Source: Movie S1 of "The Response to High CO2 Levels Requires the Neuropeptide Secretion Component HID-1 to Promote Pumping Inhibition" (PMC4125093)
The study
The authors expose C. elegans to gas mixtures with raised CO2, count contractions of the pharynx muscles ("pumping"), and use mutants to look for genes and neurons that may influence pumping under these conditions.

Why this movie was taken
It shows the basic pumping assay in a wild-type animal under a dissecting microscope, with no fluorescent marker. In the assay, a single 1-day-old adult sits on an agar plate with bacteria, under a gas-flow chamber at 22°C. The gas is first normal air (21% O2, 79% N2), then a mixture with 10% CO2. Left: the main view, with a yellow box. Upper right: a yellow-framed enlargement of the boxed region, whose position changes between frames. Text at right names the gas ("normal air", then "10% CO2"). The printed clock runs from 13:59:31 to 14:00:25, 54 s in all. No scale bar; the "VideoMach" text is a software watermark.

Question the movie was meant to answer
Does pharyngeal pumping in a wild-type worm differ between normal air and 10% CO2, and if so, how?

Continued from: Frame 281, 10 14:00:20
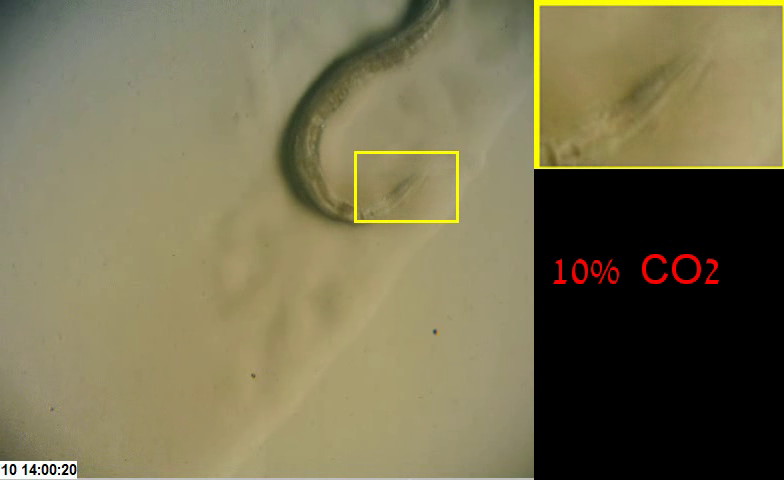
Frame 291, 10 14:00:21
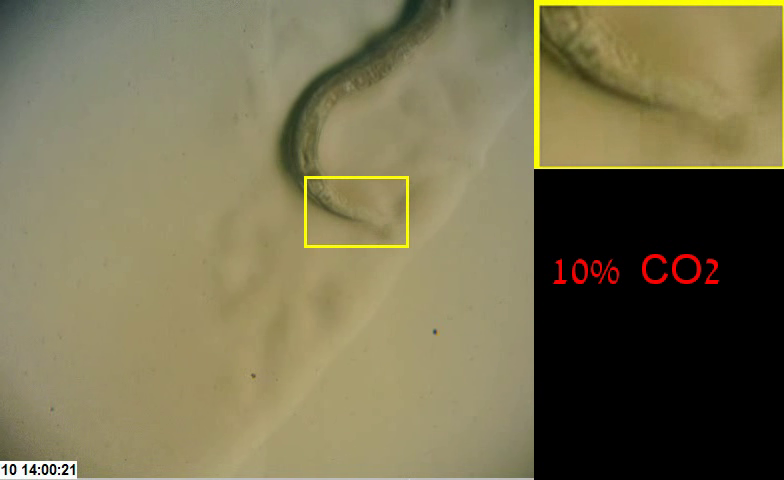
The worm carries its new reversal further under 10% CO2 while its head swings toward the opposite side. In about a second, the front of the intestine draws back around the bend by more than a body width, and the trunk slides back along its curve against the fixed agar. Backing drive, probably through AVA and A-type motor neurons, is therefore sustained beyond the first slip. The neck uncurls as it withdraws, and the nose tip darkens and blurs as it swings out, probably because it tilts or lifts out of focus. Head muscle thus stays active during backing. The earlier reversals in air keep a spontaneous cause open.

The terminal bulb is clear ahead of the dark intestine, with a pair of short dark marks, possibly grinder or lumen. They keep similar spacing as the bulb slides back, then become oblique lines as the neck turns. Their pattern changes little from view to view despite fast travel, with no back-and-forth stroke. In air, movement of this size came with clear changes inside the bulb, so this moderately supports a quiet pharynx.

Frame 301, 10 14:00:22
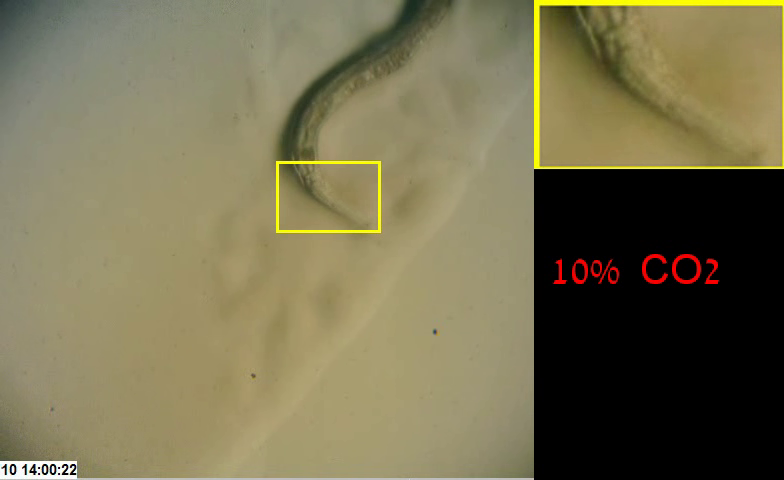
The worm keeps backing up under 10% CO2, but the pace eases. Over roughly a second, the front of the intestine and the nose withdraw by a little over half a body width, while the main trunk bend holds its place against the agar. Backing drive, probably through A-type motor neurons, therefore continues, perhaps more weakly. The head also straightens out of its curve, and its tip, blurred a moment ago, becomes a clearer taper, probably because it settles back into the focal plane. The large sideways swing has ended, so neck muscle tone is probably becoming more even on the two sides.

The terminal bulb stays visible for part of the withdrawal as a small oval with dark marks just ahead of the intestine. Views now come about twelve times a second, fast enough to sample a normal pump two or three times. Across them the marks drift with the neck and keep their arrangement, with no back-and-forth grinder stroke. This favours a quiet pharynx more strongly than the sparser views did, although the bulb then turns and loses detail, and the air rate was never counted.

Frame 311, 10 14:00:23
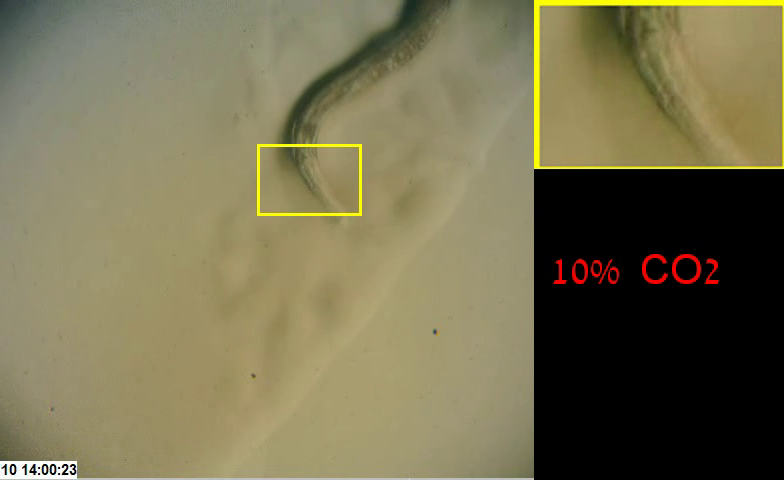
The worm continues its slow reversal under 10% CO2 while its head swings back toward the line of the neck. Over about a second, the front of the intestine withdraws by roughly another half body width, and the main trunk bend keeps its place against the agar. Backing drive therefore persists at a low level, probably through A-type motor neurons. The nose moves sideways more than it retreats, in the same direction as the earlier swing, so that swing had slowed rather than ended. Neck muscle on the outer side of the bend is probably shortening as the inner side relaxes.

Early on, dark branching lines cross the terminal bulb region just ahead of the intestine, probably grinder or lumen edges. They keep their pattern between neighbouring views and mostly slide backward with the neck, with no distinct grinder stroke. At about twelve views a second a normal pump should alter them two or three views apart, so this supports a quiet pharynx until the bulb leaves the enlargement.

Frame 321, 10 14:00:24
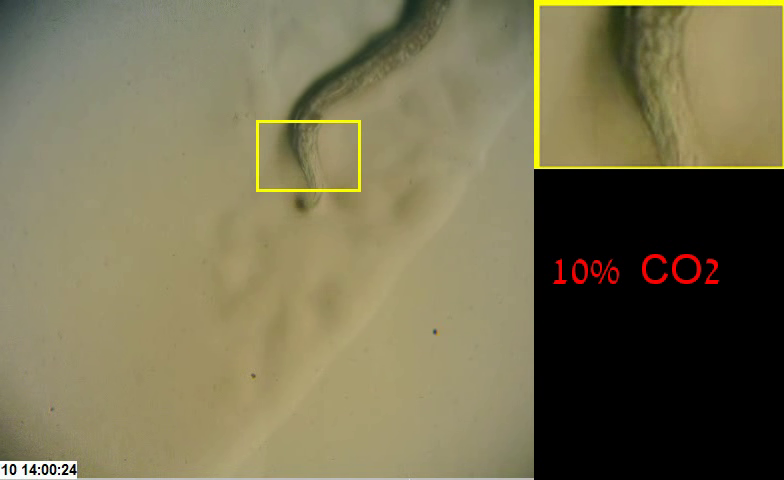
The worm's reversal nearly fades out under 10% CO2 while its head bends the other way. Over about a second the trunk bend holds against the agar and the front of the intestine slips back only slightly, so backing drive is probably running down. The nose first sweeps slowly across the line of the neck, then in the last fraction of a second hooks sharply to the side opposite its recent swing. Its tip darkens, probably by tilting out of focus. Head motor neurons such as SMD and RMD are therefore probably still switching sides, as they did during the earlier pause, so low travel again does not mean general paralysis.

Dark lines just ahead of the intestine, probably bulb or lumen edges, keep a similar arrangement across successive views and mainly shift with the bending neck. No distinct grinder stroke appears, and about twelve views a second should catch one at the normal rate. The pharynx therefore probably remains quiet while the head muscles work, though with one animal and no counted air rate the size and cause of the effect stay unproven.

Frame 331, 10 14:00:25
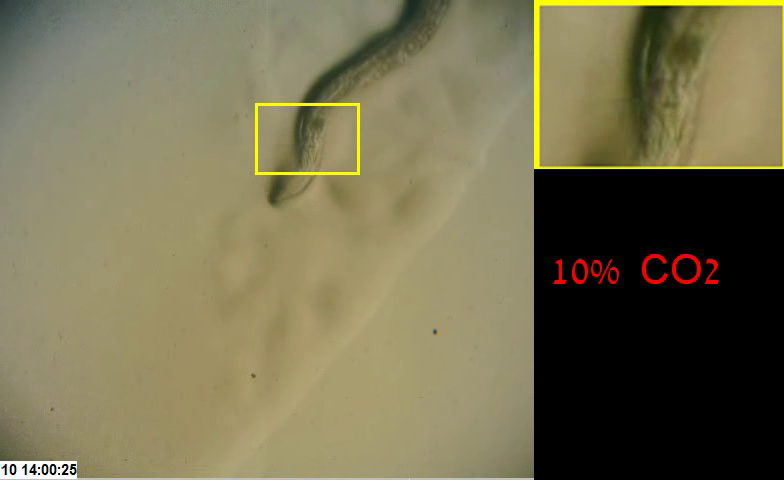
The worm ends its reversal and bends its head further before starting to open it out, still under 10% CO2. The nose hook deepens to the same side while the neck behind it straightens. In the last fraction of a second the hook opens, leaving the head tapered obliquely to that side. The trunk bends hold their place and the front of the intestine slips back no further. It may edge forward slightly, but neck straightening could explain that. Backing drive has therefore probably lapsed while head motor neurons still shape the bend.

The terminal bulb is now sharp and comparatively steady, just ahead of the dark intestine. Its small cross-linked dark marks, probably grinder or lumen edges, keep the same arrangement for most of a second, changing no more than the intestine, at about twelve views a second. Three or four normal pumps should have been visible in that time. This is among the best support for a quiet pharynx in CO2, alongside a head that still moves, so inhibition of feeding without general paralysis is the favoured reading. A slow or occasional pump could still be missed in so short a stretch, and no rate was counted in air.

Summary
A hermaphrodite on bacteria feeds with its pharynx, whose rhythmic muscle contractions draw in bacteria and whose terminal-bulb grinder crushes them. Separate motor circuits drive the trunk and head. In air, the worm crawled slowly forward while searching with its head (13:59:31–39), made a short reversal (about 13:59:42–45), turned shallowly and ran forward (13:59:46–50). In these stretches the grinder region repeatedly changed shape and dark spots blinked in the pharynx, probably its lumen opening as it pumped. The worm began another reversal at 13:59:51, just before the label changed to 10% CO2 at 13:59:52. The bulb still changed for the next few seconds, and two dark slits opened in the anterior pharynx at 13:59:55. By about 14:00:00 the bulb had become almost unchanging. The trunk stayed nearly still from about 13:59:57 to 14:00:09 while the head kept bending. The worm made a deep turn and weak forward start by 14:00:15–19, then a slow reversal that ended by 14:00:25. Backing probably used AVA and A-type motor neurons, forward travel AVB and B-type.

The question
Yes, in this animal pumping probably differs: it is active in air and stops or becomes very rare within several seconds of the switch to 10% CO2, without general paralysis. When the bulb is followed and successive views are compared, its interior matches poorly in air (median correlation about 0.8, often 0.6–0.7) but closely in later CO2 (about 0.92–0.97), even where the neck moves by the same amount. The intestine just behind matches well in both gases, so movement alone does not explain the difference. In the companion movie a hid-1 mutant under the same gas keeps a changing grinder region even when almost still, so pumping would have been detectable. The best quiet stretches are 14:00:00–14:00:04 and 14:00:22–14:00:25; in the latter, about twelve views a second should catch every normal pump. Limits: in air the five or six views a second allow no count, so the expected four or five pumps per second comes from other work. One blurred air stretch (13:59:39–40) also looked quiet, and one change at 14:00:06 could be a single pump. One animal without a return to air cannot establish cause.

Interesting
First, pumping seems to fade over several seconds rather than at the label change, and the anterior lumen stayed visibly open for about half a second at 13:59:55, longer than a usual 0.2 s pump. CO2 may first prolong contraction, or gas may simply arrive late. My confidence is low. High-speed imaging or electropharyngeograms with a measured gas arrival time would separate these.

Second, the pharynx and trunk were quiet for about ten seconds while the head kept searching. I am confident of the dissociation, but not of its cause. On food, other worms slow briefly and then make more omega turns when CO2 rises [PMC3115024], which fits the pause and the deep turn at 14:00:14; the first reversal began before the label and the later one is not typical, since those worms reversed less. In that study removing BAG alone had little effect on food, so repeated gas switches should compare wild type with animals lacking both AFD and BAG.

Third, the hid-1 mutant, which lacks a protein needed to make dense core vesicles that carry neuropeptides, appears to keep pumping in CO2. This suggests that the arrest is an active signal, probably peptidergic, rather than direct poisoning of pharyngeal muscle. That is a guess from two animals; restoring hid-1 only in neurons and scoring pumping under CO2 would test it.

